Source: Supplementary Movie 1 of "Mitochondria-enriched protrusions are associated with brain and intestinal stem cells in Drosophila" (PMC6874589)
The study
The authors use electron microscopy, immunostaining and live imaging to examine the structure and possible function of the thin cytoplasmic protrusion carried by quiescent neural stem cells (NSCs) in the young Drosophila larval brain. The protrusion links the cell to the neuropil.

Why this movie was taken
It is the live recording of microtubules in NSCs without drug treatment. Dissected, unfixed larval brains express two green proteins under the NSC driver insc-gal4: EB1-EGFP, which binds the plus ends of growing microtubules, and CD8-GFP, a membrane protein that outlines cell bodies and protrusions. Both appear in the same greyscale image, so they cannot be separated by colour. Single panel, confocal time-lapse, labelled "NSCs" and "EB1" in the first frame; scale bar 3 µm. No clock is visible in the frames supplied and the frame interval is not stated. The feeding condition of this larva is not stated.

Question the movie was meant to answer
Where is EB1 signal found in NSC bodies and protrusions, and does it change or move over time, and if so how?

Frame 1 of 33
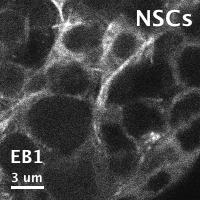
These are neural stem cells (NSCs) in a living larval brain, packed among cells that do not express the driver. Earlier work shows that a quiescent NSC keeps a thin protrusion reaching the neuropil, which it loses or remodels around reactivation. Microtubules would give such a protrusion support and a transport track. EB1 recognises the fresh, GTP-like cap of a growing microtubule, so in other cells EB1-EGFP forms comets that advance with polymerisation and vanish when growth stops. The movie tests whether microtubules grow in these protrusions, and in which direction.

At the start, the labelled cells hold signal in their cytoplasm and at their borders. One probable cell body has a strongly labelled rim around a dark interior about 2 µm across, most likely its nucleus. Beside it, a slender process curves between unlabelled or weakly labelled neighbours for roughly 10 µm, brightest in its upper stretch and fainter beyond; it is probably a protrusion, though its connection to that cell is unclear. Its brightness could reflect EB1 on dense microtubules, CD8-GFP on closely spaced membranes, or both. A compact group of bright puncta in another cell could be EB1 or CD8-GFP in vesicles. Only movement can identify growing plus ends, so microtubule dynamics and polarity remain open.

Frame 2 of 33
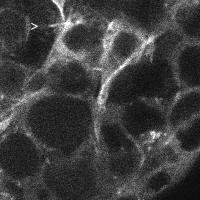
The NSC cytoskeleton and membranes keep the same overall layout over this single interval. The long curved process holds its course and its bright upper stretch, so most of its signal comes from something stable: a persistent microtubule bundle carrying EB1, CD8-GFP in the membrane, or both. A lone moving comet would not leave such a lasting band.

Finer structures do differ. At the bright junction beside one cell body, now approached by the authors' arrowhead, a thin streak reaches perhaps 0.3 µm further outward, while the arm on the opposite side has become a brighter spot. Microtubule growth could do this, but so could a fine membrane projection shifting in or out of focus, and one step this small is close to noise. The puncta in the other cell have rearranged within the same patch, which fits local vesicle jostling better than directed growth. No comet can be followed yet, so polarity remains open.

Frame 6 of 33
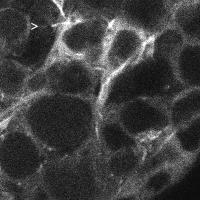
A fine structure at the edge of the upper cell grows out and then shrinks, while the long process keeps its course. The streak at the arrowhead lengthens through frames 3 and 4, to roughly 0.4 µm beyond its first extent, then shortens, so by frame 6 it is back where it began. The gain accumulates over three successive intervals, so it is unlikely to be noise. Microtubule growth followed by shrinkage would look like this; so would a fine membrane projection extending and retracting, and a slight focus shift could add to it. The streak is labelled along its whole length, whereas EB1 alone should favour a growing tip.

The long process still suggests a persistent microtubule bundle, stable membrane, or both, although one part of its bright upper stretch dims by frames 5 and 6. Its fainter lower stretch now shows a narrower filament, but no spot can be followed along it, so growth direction there stays unknown. A bright strip has built up along the rim of the upper cell, beneath its dark interior.

The clustered puncta spread beside the neighbouring dark nucleus, then blend into a streaky band. Vesicles shifting within the perinuclear cytoplasm would fit, as would microtubules entering the plane. Several nuclear outlines also changed.

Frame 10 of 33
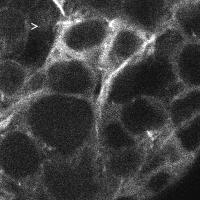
The arrowhead's streak keeps shrinking, by about another 0.4 µm from frame 6 to frame 10, so growth there has given way to steady withdrawal. Its outer part stays bright as it comes in during frames 6 to 9. A microtubule that has stopped growing should lose its EB1 cap, so this suits a small membrane projection retracting, or labelled material carried inward, better than a cap alone. A fibre leaving the plane remains possible. The strip beneath that cell's nucleus also weakens, and the bright process that met this junction from above begins to separate from it.

The NSC's long process keeps a stable core. In its lower stretch, the thin filament reaches perhaps a few tenths of a micrometre farther from the bright stretch by frames 8 and 9, then dims. A microtubule growing that way and losing its cap would look like this, but so would a fibre tilting through focus, so this is only a hint of polarity.

In the other cell, the streaky perinuclear band breaks into puncta by frame 8 and ends as one compact patch against the nucleus, while the short streak beside it fades. Vesicles carrying CD8-GFP may be clustering; EB1 at a microtubule-organising centre is also possible. Nuclear outlines shift too, so focus drift may contribute.

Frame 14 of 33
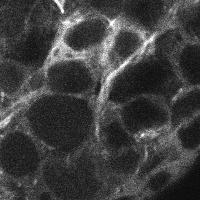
The NSC's long process keeps its stable core, and its lower filament now looks like a lasting structure rather than a growing tip. This segment brightens through frames 11 to 13, but its far end stays in about the same place, so the earlier hint of outward polarity weakens. EB1 loading onto a persistent microtubule bundle could do this, as could membrane coming into focus.

In the other cell, the compact patch spreads along the nuclear edge into a short band with shifting bright grains. Such local rearrangement suits vesicles or Golgi membranes carrying CD8-GFP better than a fixed microtubule-organising centre. A thin curved fibre becomes distinct beyond the patch at frame 12 and persists to frame 14. Because it brightens along a faint earlier trace rather than lengthening steadily from one end, a microtubule or membrane fold entering the plane is at least as likely as new growth.

The streak the arrowhead marked has not regrown. No comet can be followed.

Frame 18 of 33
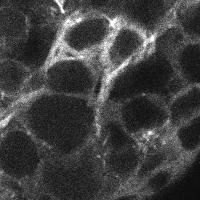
The long process keeps its course, but the signal in it is being redistributed. One part of its narrow bright upper line has dimmed again by frames 17 and 18, having regained brightness by frame 13, while the line on either side stays bright. EB1 exchanging on a lasting microtubule bundle could do this, as could membranes tilting through focus. The lower filament turns beaded without its end advancing. Beyond it, at frame 18, a streak about half a micrometre long and a few spots appear; they could be comets, but vesicles in a fine continuation would look similar.

In the other cell, the perinuclear band condenses at frame 16, then loosens into grains reaching into the cytoplasm, which favours mobile vesicles or Golgi membranes. The curved fibre beyond stays in place while its bright segments shift and fade, so it is not simply growing from one end.

A spot on that nucleus's far rim at frame 17 may be the one seen farther along at frame 18. Two sightings cannot distinguish a vesicle from a growing plus end.

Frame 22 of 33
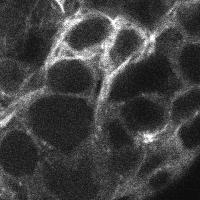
The end of the protrusion's lower filament now appears to creep outward, away from the bright upper stretch. It carries a bright spot at frames 19 and 20, and although the spot dims and splits at frames 21 and 22, the outermost part of the signal lies about half a micrometre farther along by frame 22. A growing plus end loaded with EB1 would move this way. The dim frames make the link tentative, and a fibre tilting through focus could imitate it. The streaks beyond it join into a faint strand at frames 19 and 20, then fade.

In the cell beside the process, the scattered perinuclear grains pull together again. They condense against the nucleus by frame 19, and by frames 21 and 22 the enlarged bright patch joins a strand along the nuclear edge. Golgi or vesicle membranes gathered by motors would fit. An organising centre also would: in the paper's recording of an activated neuroblast with EB1, a compact focus sends out streaks that move away from it.

The spot on the nucleus's far rim stays nearly in place through frame 21, weakening my earlier suggestion that it was travelling. The curved fibre persists. New fine lines cross a previously dark neighbouring cell at frames 21 and 22, but a focus shift probably exposed them.

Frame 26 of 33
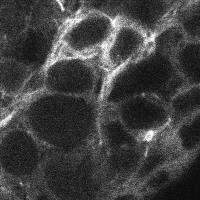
The end spot of the protrusion's lower filament becomes bright and continues outward, giving the best evidence so far of growth toward the far end of the process. It lies at the tip in frames 23 and 24, then about 0.4 µm farther in frames 25 and 26, with a thin line behind it. Since frame 19 it has advanced about 1.2 µm, or 0.2 µm per frame. EB1 on a microtubule growing away from the upper stretch fits, and other work finds mainly plus-end-out microtubules in this protrusion [PMC10913722]. A carried vesicle, or a fibre tilting steadily through focus, could also do it, and the cell body has not been traced.

The perinuclear patch has stayed compact since frame 19 while the fine strands near it change, so it looks like a lasting organelle. A strand along the nuclear edge weakens by frame 24, leaving a spot near its far end, then rejoins the patch by frame 26. The curved fibre fades at frame 23, and its brightest part lies progressively closer to the patch through frames 24 to 26, by roughly 0.4 µm or more. That could be EB1 advancing toward the patch, a carrier moving inward, or a fibre tilting through focus. Strands meeting at one focus favour an organising centre, but Golgi membranes are not excluded.

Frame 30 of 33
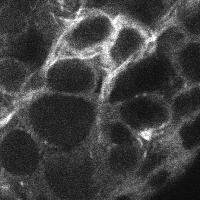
The outward advance in the protrusion stops: the filament's end spot holds its place in frames 27 and 28, then breaks up and fades by frame 30. In frames 27 and 28 a fainter strand also appears beyond it, for more than a micrometre. A second microtubule could have grown there and lost its EB1 cap by frames 29 and 30. However, that added length appears at once, with no moving spot, and fine streaks lay in the same stretch near frames 18 to 20, so a lasting fibre passing through focus fits equally well.

In the neighbouring cell, the perinuclear patch stays compact while strands beside it swap sides. The strand along the nuclear edge weakens, though its end spot flares once more in frame 28. On the opposite side, an arm appears by frame 28 and bends outward through frames 29 and 30. This suits microtubules growing from an organising centre, or a membrane edge entering focus, since it follows a neighbouring cell's border. The curved fibre's bright part stops approaching the patch.

At the upper cell, fine curved filaments appear outside its border in frames 28 to 30, as the bright process that once met it breaks up and dims. Thin membrane projections or microtubules could look like this, and the nearly simultaneous changes suggest focus drift contributes.

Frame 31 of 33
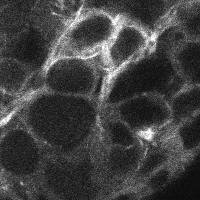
The protrusion's lower filament returns along the same path after breaking up in frame 30, so the structure itself probably persists while its signal comes and goes. It is again a thin, fairly continuous line, without a bright end spot, and it ends a few tenths of a micrometre short of where that spot halted. The earlier advance has therefore not resumed. EB1 reloading onto a lasting microtubule bundle would fit, as would a fibre tilting back into focus.

In the neighbouring cell, the perinuclear patch stays compact while the arm along the border dims, arguing against sustained growth there. The curved fibre now shows a straighter bright segment reaching roughly a micrometre farther from the patch, the opposite of its earlier inward shift. A microtubule could have grown outward, but one step cannot separate this from refocusing. A short new streak near a neighbouring border is equally ambiguous.

Beside the upper cell, the curved filaments have given way to a straight strand along its border and a short, bright-tipped one standing off it. So much change in one interval suits a moving focal plane, though microtubule or membrane turnover could contribute.

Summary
Quiescent NSCs are thought to use microtubules to support their neuropil-linked protrusion and to carry cargo along it. EB1 marks growing plus ends, whereas CD8-GFP marks membranes, and this recording mixes the two. Across frames 1 to 31 (the last two are blank) the probable protrusion kept its course, consistent with a lasting microtubule bundle, stable membrane, or both. Its signal was less constant. One part of the upper line dimmed by frames 6 and 7, recovered by frame 13 and dimmed again by frame 18. The end of its lower filament advanced outward by about 1.2 µm from frame 19 to 25, halted through frame 28, broke up by frame 30 and returned shorter at frame 31.

Around the cell bodies, the arrowhead's streak lengthened by about 0.4 µm to frame 4, shrank by about 0.8 µm by frame 10 and did not regrow. A perinuclear cluster spread and regathered in frames 1 to 18, then stayed compact and bright from frame 19 to 31 with changing strands beside it. Nuclear outlines also changed, so focus shift probably explains some of this.

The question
The movie answers this partly. The combined signal lies in cytoplasm around dark nuclei, along cell borders, in a perinuclear patch and along the probable protrusion (frames 1, 6, 18, 26 and 31). It does change and move. The clearest directed motion is the filament's end spot, which moved away from the bright upper stretch at about 0.2 µm per frame (frames 19 to 25). The arrowhead's streak grew and then withdrew (frames 1 to 10), strands beside the patch came and went, and other fine streaks could not be followed. Outward plus-end growth in the protrusion is therefore supported, but by one event, and a vesicle or a tilting fibre could imitate it. In the paper's recording of an activated neuroblast, EB1 streaks moved away from a compact focus at roughly 0.3 to 0.8 µm per frame, so comets can be followed with this reporter. The shared label, focus shifts and unknown interval leave EB1's specific location and the growth speed unresolved. The process was not traced from a cell body to the neuropil, so even its identity is probable.

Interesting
1. The lower filament's end spot advances outward, stops and breaks up (frames 19 to 30). A plus-end-out microtubule may have grown and then lost its cap, in line with the polarity other work reports for this protrusion [PMC10913722]. I am fairly sure of the displacement, less sure of the cause. Fast volume imaging of EB1 with a separate tubulin marker and kymographs, plus a microtubule drug, would test it.

2. The perinuclear cluster changes from scattered grains to a steady compact patch with strands meeting it (scattered at frame 18, compact from 19 to 31). It resembles the EB1 focus in the activated neuroblast, and interphase neuroblasts keep one active centrosome [PMC7433902], whereas quiescent NSCs of newly hatched larvae have immature ones [PMC10913722]. The cell may be reactivated or a focus may have entered the plane; Golgi membranes remain possible. I am sure of the rearrangement, moderately inclined to an organising centre. EB1 with centrosome, Golgi and cell-cycle markers would test this.

3. The bright process above the arrowhead's junction reaches it at frame 1, ends about half a micrometre short by frame 18 and is no longer distinct there at frame 31. A contact between cells may have withdrawn, or the process left focus. Confidence in withdrawal is low. A red membrane marker in single labelled cells, imaged in volume, would distinguish these.

